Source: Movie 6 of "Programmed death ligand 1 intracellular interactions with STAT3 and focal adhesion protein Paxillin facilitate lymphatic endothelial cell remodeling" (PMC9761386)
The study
The authors ask whether a three-residue motif (TSS) in the cytoplasmic tail of PD-L1 matters for lymphatic endothelial cells. They use the mouse line SVEC4-10, stably transduced with GFP-tagged wild-type PD-L1 or a version with TSS mutated to AAA (Pdl1 CyMt), and expose the cells to inflammatory cytokines.

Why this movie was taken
It belongs to a set of eight live films of scratched monolayers (vehicle, IFNα, TNFα, or both; two films per treatment). From the listing order this should be Pdl1 CyMt cells with TNFα; the treatment is given in the text, but the genotype is inferred from the order. A confluent monolayer was scratched with a pipette tip and put in treatment medium containing SiR-actin, a live F-actin probe. Single greyscale panel, Cy5 channel (brighter means more probe signal), 10× objective, one image every 10 min. The scratch runs vertically through the middle. No clock or scale bar is visible; the paper does not say what the bright round objects are.

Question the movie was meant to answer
How do the cells and their F-actin behave around the scratch over time under this treatment?

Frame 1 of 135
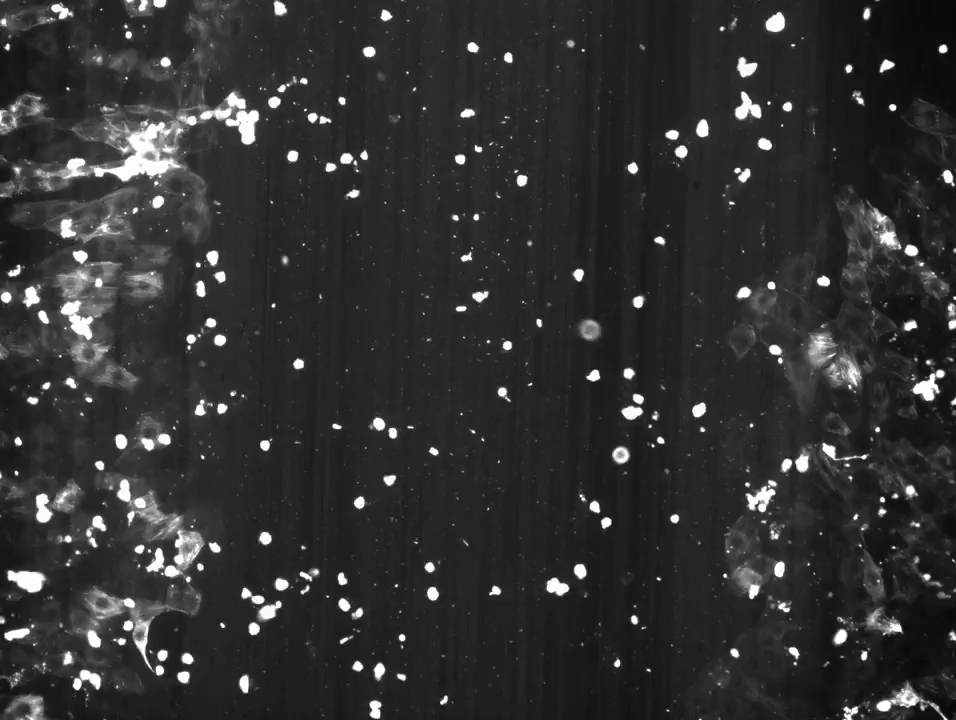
This is a wounded sheet of SVEC4-10 mouse lymphatic endothelial cells. Such cells normally adhere to one another through junctions backed by actin. When an edge is freed, they typically extend lamellipodia, pull on stress fibres anchored at adhesions and crawl into the gap, often still joined to their neighbours. TNFα signals through NF-κB and, in other endothelia, reorganises actin, loosens junctions and can kill cells when survival signalling is weak. The film asks how cells probably carrying PD-L1 with its TSS motif mutated to AAA handle repair under that cytokine. SiR-actin reports only F-actin, so PD-L1 itself is not seen.

The wound is still fully open, with two ragged margins facing a wide gap that contains no spread cells. Marginal cells are flat, with parallel stress fibres and dark, actin-poor nuclear regions; one near the lower left margin tapers to a thin tail beside a concave edge, suggesting tension. Staining varies strongly between cells, perhaps because the probe is still loading or because some cells were damaged by the tip. The compact, intensely labelled bodies over both gap and sheet are probably rounded, detached or dying cells and fragments, but one frame cannot establish their identity or whether TNFα contributed.

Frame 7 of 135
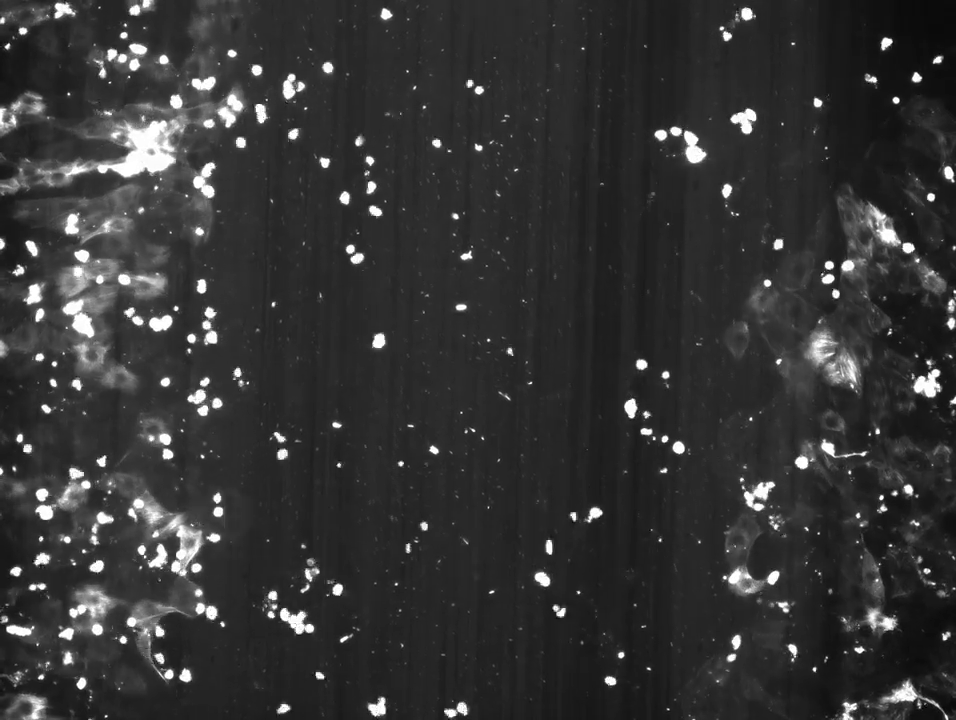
Over this first hour the sheet remodels its edges but does not begin closing the wound: both margins stay close to their starting positions and no spread cell enters the gap. An early lag is common in scratched endothelium while cells build protrusions and new adhesions, so this says little yet about TNFα or the PD-L1 mutation.

The visible changes are local and look contractile. The tapered cell at the lower left margin loses its sharply drawn, actin-rich tail and becomes broader and dimmer, while its neighbour keeps a thin F-actin line along the concave free edge. On the opposite lower margin, the foremost cell parts from the tissue behind it within about 20 minutes. A rounded, actin-poor opening is left on its sheet side, rimmed by a deep crescent edge with F-actin concentrated near its lower end. Actomyosin tension between remaining adhesions would probably produce such arcs.

Many intensely labelled bodies in the gap change places and regroup between successive images, too erratically for crawling, so they are probably loose cells or fragments carried by the medium. Others stay on the sheet, apparently attached or trapped.

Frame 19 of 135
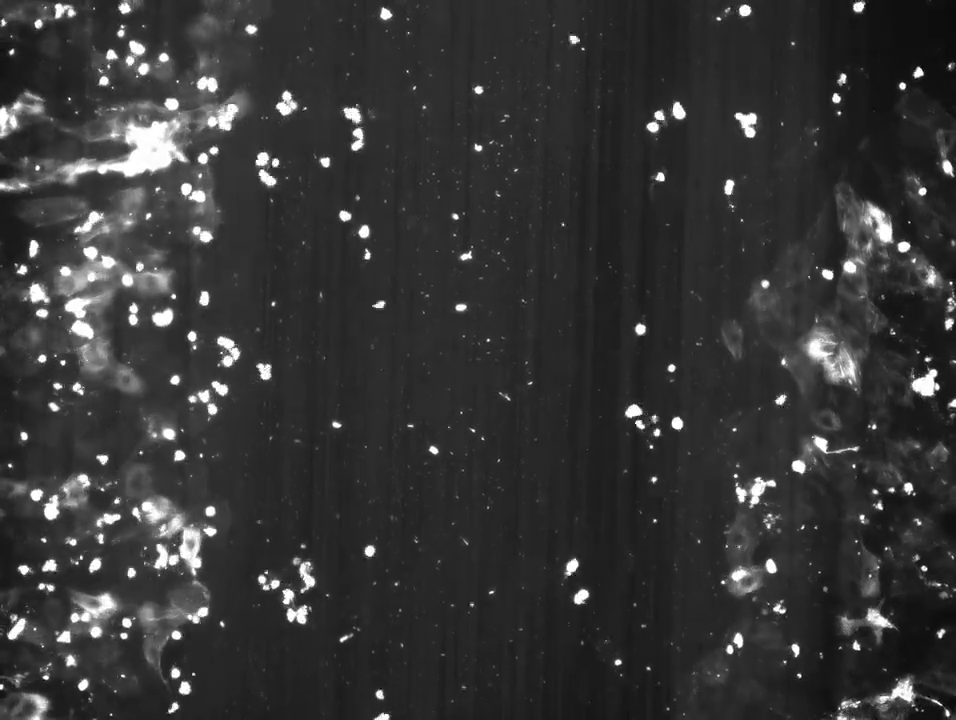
Edge cells begin to change from contracting to protruding, but after about two and a half hours the two sheets together have moved into the gap by only one or two percent of its width and no spread cell occupies it. At the lower left margin, the concave edge with its thin F-actin line gives way to a rounded, faintly labelled lobe that persists once formed. This is probably a lamella, in which Rac- and Arp2/3-driven actin assembly now outweighs tension along the edge. Beside the intensely labelled cell on the upper left margin, a similar fan-shaped front edges slightly into the gap. The crescent-edged opening behind the foremost cell on the opposite margin also becomes shallower, so that contraction was not simply progressive retraction.

Nearby, the cell with fanned stress fibres becomes more intense at one end, through actin reorganisation or perhaps an overlying round body. Loose bodies in the gap become sparser and more clustered, consistent with drift and mutual sticking. Slow repair cannot yet be attributed to TNFα or the mutation.

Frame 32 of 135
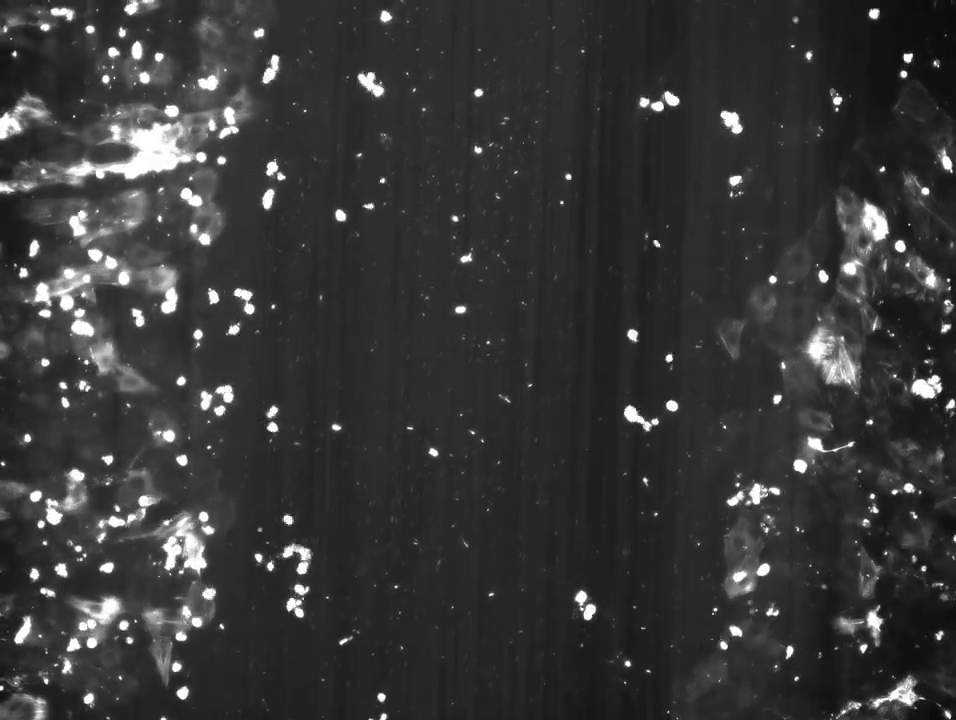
Marginal cells are polarising and rebuilding their F-actin while both sheets creep forward very slowly: after about four hours the gap has narrowed by roughly two percent and no separate spread cell occupies it. Midway down the left margin, a rounded cell gradually draws out into a point facing the wound, and a neighbour above it develops a straighter actin band along its length, probably stress fibres bearing tension between adhesions. Thin, weakly labelled cell fronts above these become clearer without moving far, so continued SiR-actin uptake may explain part of that gain.

At the lower left, the tapered cell becomes a wedge with distinct fibres converging on its tip. The rounded lobe beside it stays spread, partly overlain by round bodies, so this protrusion is holding. Just above, a straight actin bundle is drawn out beside a narrow actin-poor slit, a sign that neighbours are starting to separate under tension. On the lower opposite margin, a cell shows a broader actin-labelled outline, consistent with spreading. Without a control, the slow repair cannot be assigned to TNFα or the mutation.

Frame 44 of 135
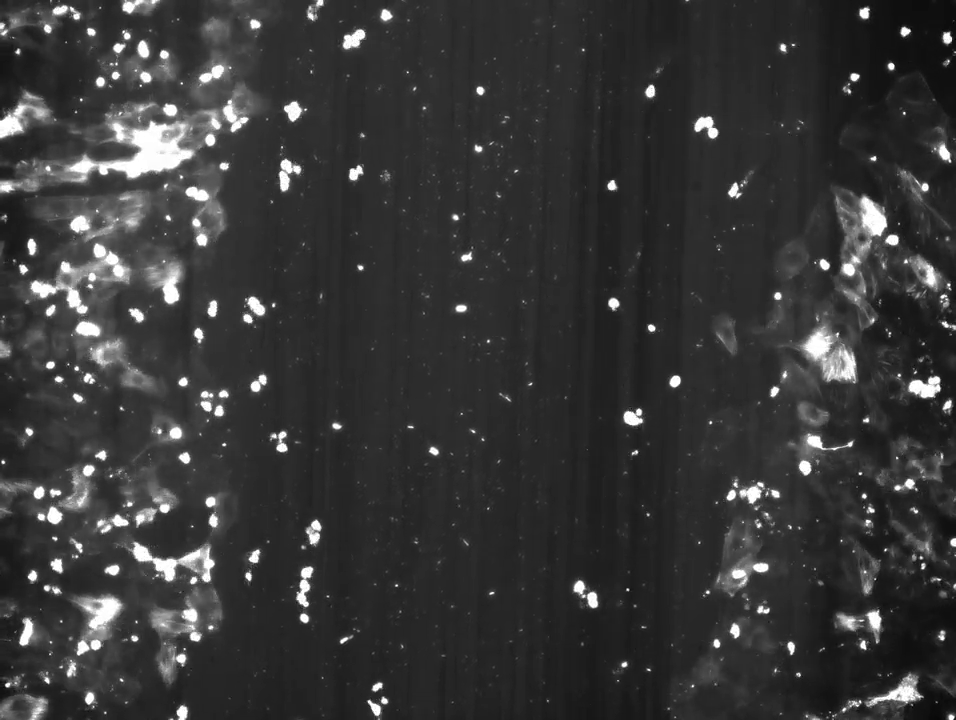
A patch of the lower left margin gives way abruptly while the rest of the sheet changes slowly. For most of these 1.7 hours, cells there stay spread, with oblique actin fibres converging on a crowded, intensely labelled region beside a narrow actin-poor slit. Then, between two successive images 10 minutes apart, they pull back toward the lower side, opening a rounded, actin-poor hole bounded below by a strongly labelled arc. Such a sudden recoil suggests that fibres under tension lost a cell-cell or substrate anchor and actomyosin drew the remaining tissue into an arc. Several round bodies are now gathered along it, so some were probably attached to these cells. Local death or TNFα-weakened junctions could explain the failure, but neither is shown.

Just below, the rounded lobe remains spread, while the neighbouring tapered cell blunts. On the opposite margin, the small wedge-shaped cell reshapes without moving far. After about six hours, the wound remains open, only about three percent narrower than at the start.

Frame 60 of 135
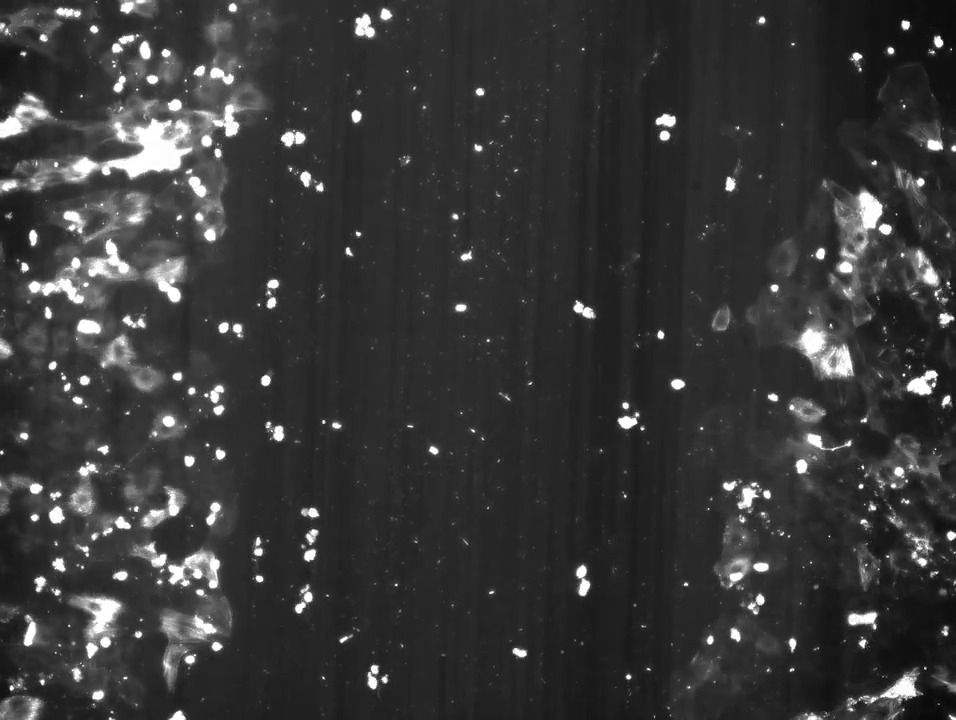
The sheet now shows local protrusion and local contraction side by side, and by eight hours slow forward drift has narrowed the gap by only about four percent. At the lower left margin the persistent lobe broadens into a fan with fibres running toward its curved front, which moves slightly into the gap. That suggests new adhesions now anchor the lamella, although F-actin labelling cannot show them. Just above, the strongly labelled arc below the hole lasts about an hour, then breaks into a clump of round bodies and a remaining cell edge. The hole nevertheless loses about a third of its area as cells on its inner side spread into it. Crawling from the rim, rather than a purse string along that arc, is the better explanation.

On the opposite side, the wedge-shaped cell ahead of the margin becomes compact and rounded. Farther down, inside the sheet, a cell with two spread, actin-rich ends collapses within the last 10 minutes into a dense block. This fits loss of adhesion under actomyosin tension, or early death; rounding for mitosis is also possible. TNFα's contribution remains untested here.

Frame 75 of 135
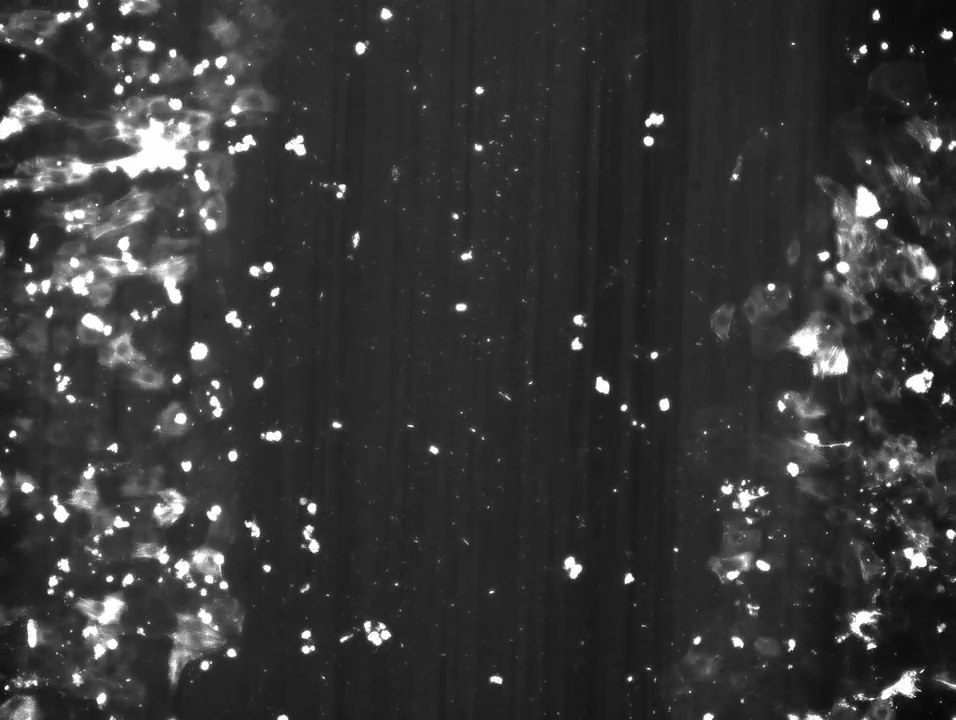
Cells around the wound keep reversing their shape while both sheets creep on, so after about ten hours the gap is only five or six percent narrower. At the lower left margin, the lamella creeps slightly farther into the gap with fibres still running toward its front, so its adhesions are probably holding. Just above it, the hole shrinks to well under half its peak area as actin-labelled cells on its inner side spread forward; the sheet is re-covering it. On the opposite side, the compact cell ahead of the margin widens back into a wedge, so its rounding was reversible, and a neighbour behind it becomes clearer.

The dense block inside that sheet first condenses further into an oval, then within about 40 minutes begins to put out ragged, spiky extensions. No daughter pair is visible, making division less likely; partial respreading or fragmentation of a dying cell fits better. Midway down the left margin, a large round body appears from one image to the next and then stays put. A faint flat cell may have rounded there for division or death, or a loose body may have stuck. TNFα's role remains unresolved.

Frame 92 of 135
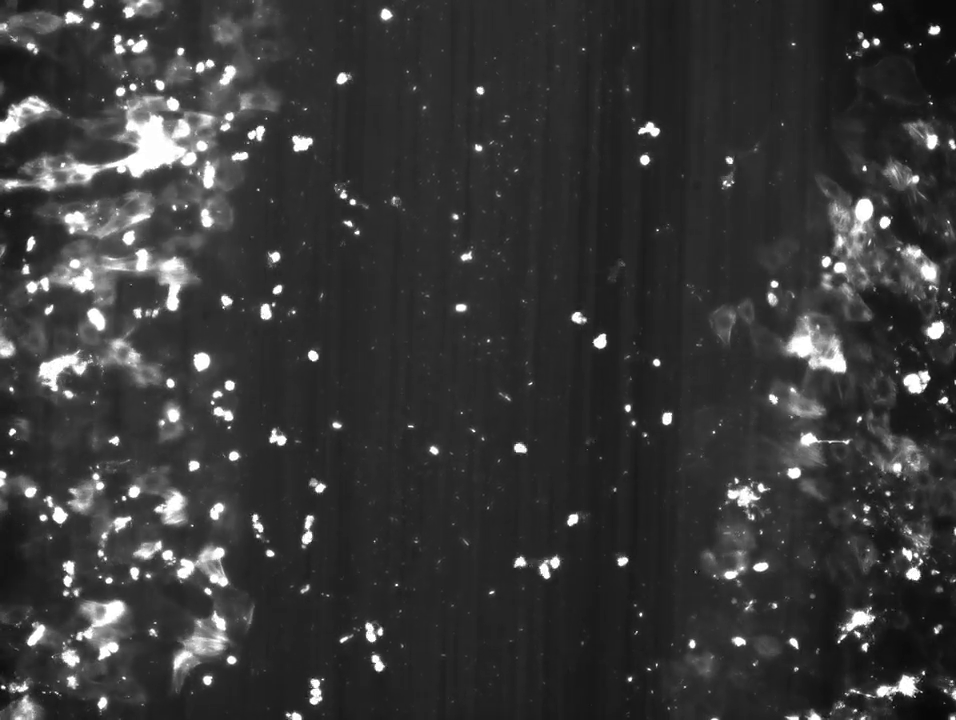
The sheet re-covers one hole, opens another and probably loses cells, while slow advance continues; the wound is still wide open after about twelve hours. Inside the left sheet, a ragged, intensely labelled mass emerges within about an hour, first as scattered fragments, then brightening in place. A faint cell collapsing and condensing its F-actin would fit, as would debris gathering on a cell. On the opposite side, the spiky, actin-rich cell near the bottom sheds small bead-like pieces but keeps its main body, so it may be dying or merely retracting.

The hole near the lower left margin shrinks to about a fifth of its peak area, so re-covering proved lasting there. Just below, between that site and the lamella, a separate actin-poor space opens. A thin concave edge spans it and the cell above forms oblique fibres, suggesting shared tension, while the lamella advances slightly and its rounded front becomes angular. The large round body midway down that margin stays round for nearly three hours without dividing, weakening normal mitosis. Ahead of the opposite margin, the wedge cell holds its place while its neighbour narrows beside it; near the top of that margin, a thin cell outlined by F-actin glides toward the gap. Death cannot yet be attributed to TNFα.

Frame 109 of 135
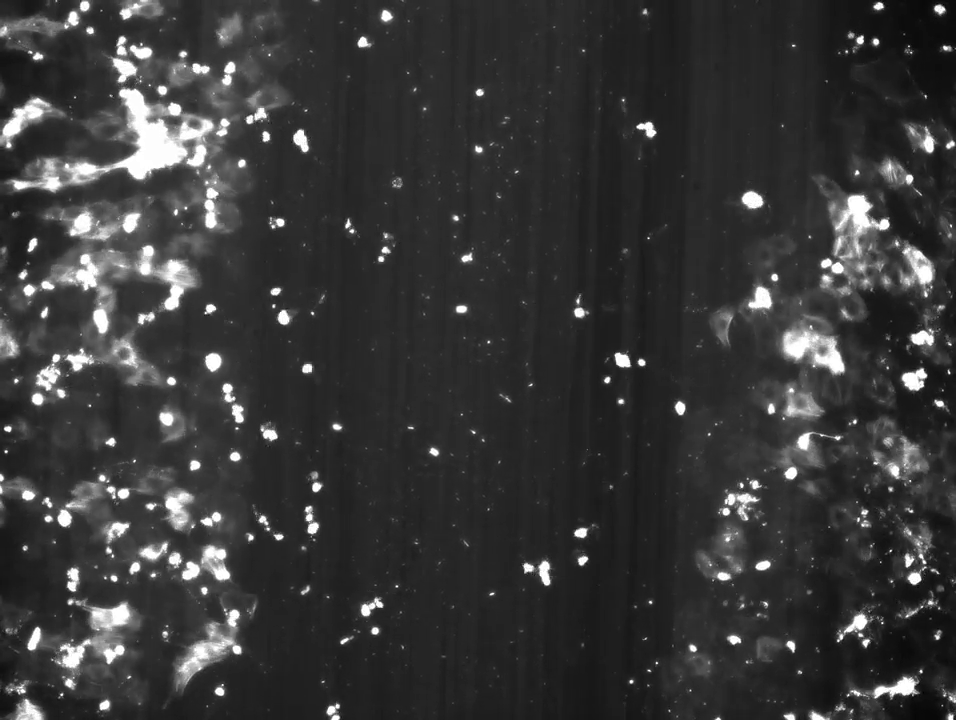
Both sheets continue their slow drift into the gap while individual cells break up or reshape, so after about fourteen and a half hours the wound is wide open but roughly seven percent narrower. Inside the left sheet, the ragged, actin-rich mass holds together for about 40 minutes, then breaks within roughly 30 minutes into round pieces that stay nearby. This fits a dying cell fragmenting into apoptotic bodies, although a loosened debris clump could look similar.

Tension also seems to fall in places. On the opposite margin, a straight F-actin strand trailing from a small, intensely labelled cell body becomes curved, as a stretched tether would after losing an anchor. At the lower left, the thin lamella narrows and its front finally draws back slightly, so its adhesions did not sustain advance, although the fibre-bearing cell beside it keeps moving into the gap. The wedge cell ahead of the opposite margin contracts into a crescent, while its neighbour becomes hard to distinguish beside a brightening, irregular body; rounding or loose debris could explain this.

The large round body midway down the left margin still has not divided. TNFα's role remains unproven.

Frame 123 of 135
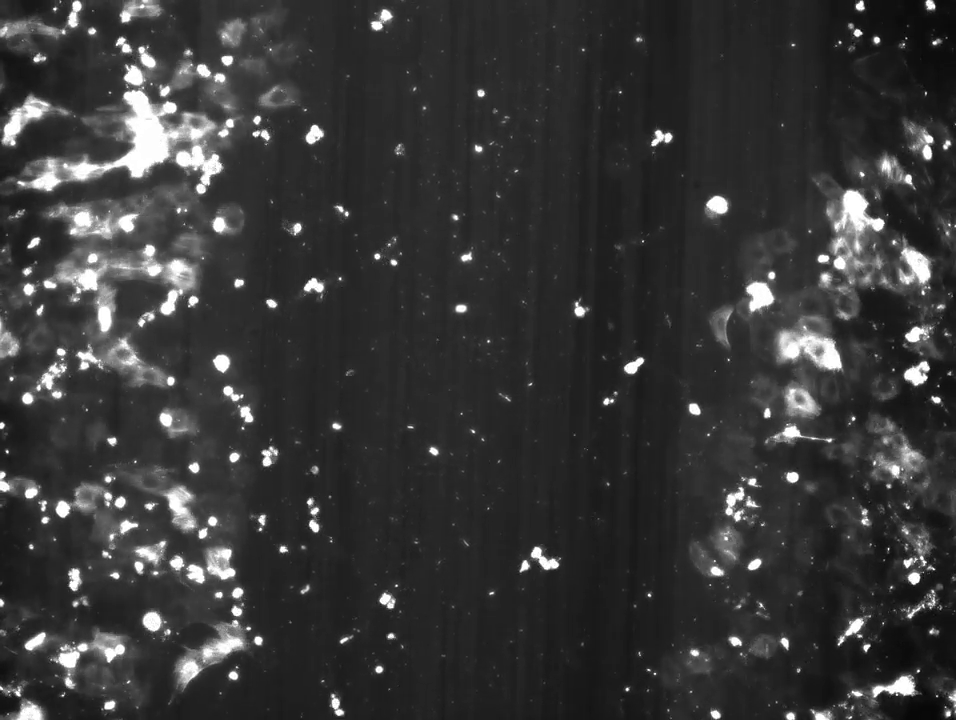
The sheet loses its hold at one point of the wound edge while the rest keeps creeping forward; after about sixteen hours the gap is some eight percent narrower. At the lower left margin, the thin angular front collapses within about 30 minutes, leaving a few small round bodies. The fibre-bearing cell beside it stays attached and in place. Behind it, between two successive images, a new oval, actin-poor hole opens with a smooth concave edge, as if a junction failed under tension; it is already shrinking by the end as a faint cell on the far side spreads.

Just inside, a spread, actin-rich cell pulls in its tail and compacts, stays blocky for about an hour, then is replaced from one image to the next by a round body slightly nearer the gap. Contraction followed by detachment fits; death or mitotic rounding remains possible, since neither fragments nor daughters are seen.

On the opposite side, the curved actin tether straightens again as its cell body elongates toward the wound, so the earlier slackening was not permanent loss of an anchor. Above it, a fan-shaped cell becomes compact around a dark nuclear region. TNFα's contribution remains unresolved.

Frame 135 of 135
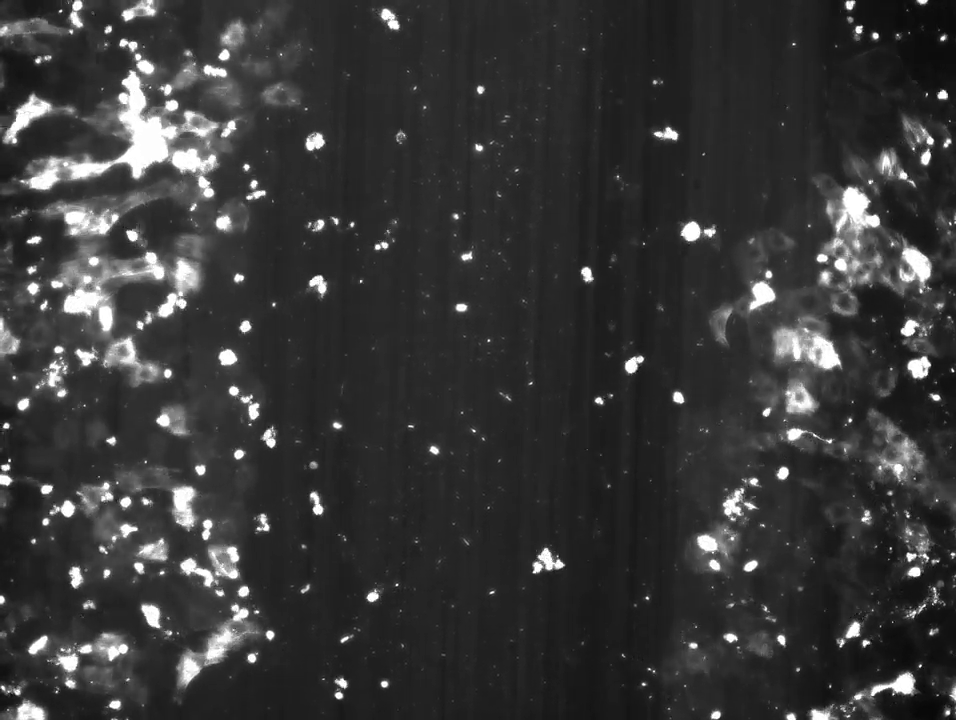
The left sheet tears open again, although slow advance on both sides has left the gap roughly a tenth narrower than at the start. Behind the left margin, faintly labelled cells bridging two actin-rich bands thin and then part, most of it between two successive images, leaving an actin-poor hole with a thin, concave F-actin edge. A narrow strand from a round body still spans part of it, then shortens and disappears within about an hour, as a retracting cell would if it lost its last anchor. The straight fibre band below then bows, suggesting that its tension became uneven or fell. This hole is still open at the end, whereas the smaller one at the lower left margin has been largely re-covered.

On the opposite side, the actin tether turns slack and wavy again as its cell body rounds, so its load really does fluctuate. Lower down, an intensely labelled round body replaces one lobe of a faint cell, through rounding or a loose body landing there.

After 18 hours, cells move collectively but very slowly, and failures inside the sheet are probably one cost of pulling on it. Weakened adhesion and death may contribute; from this film alone, neither TNFα nor the mutation can be held responsible.

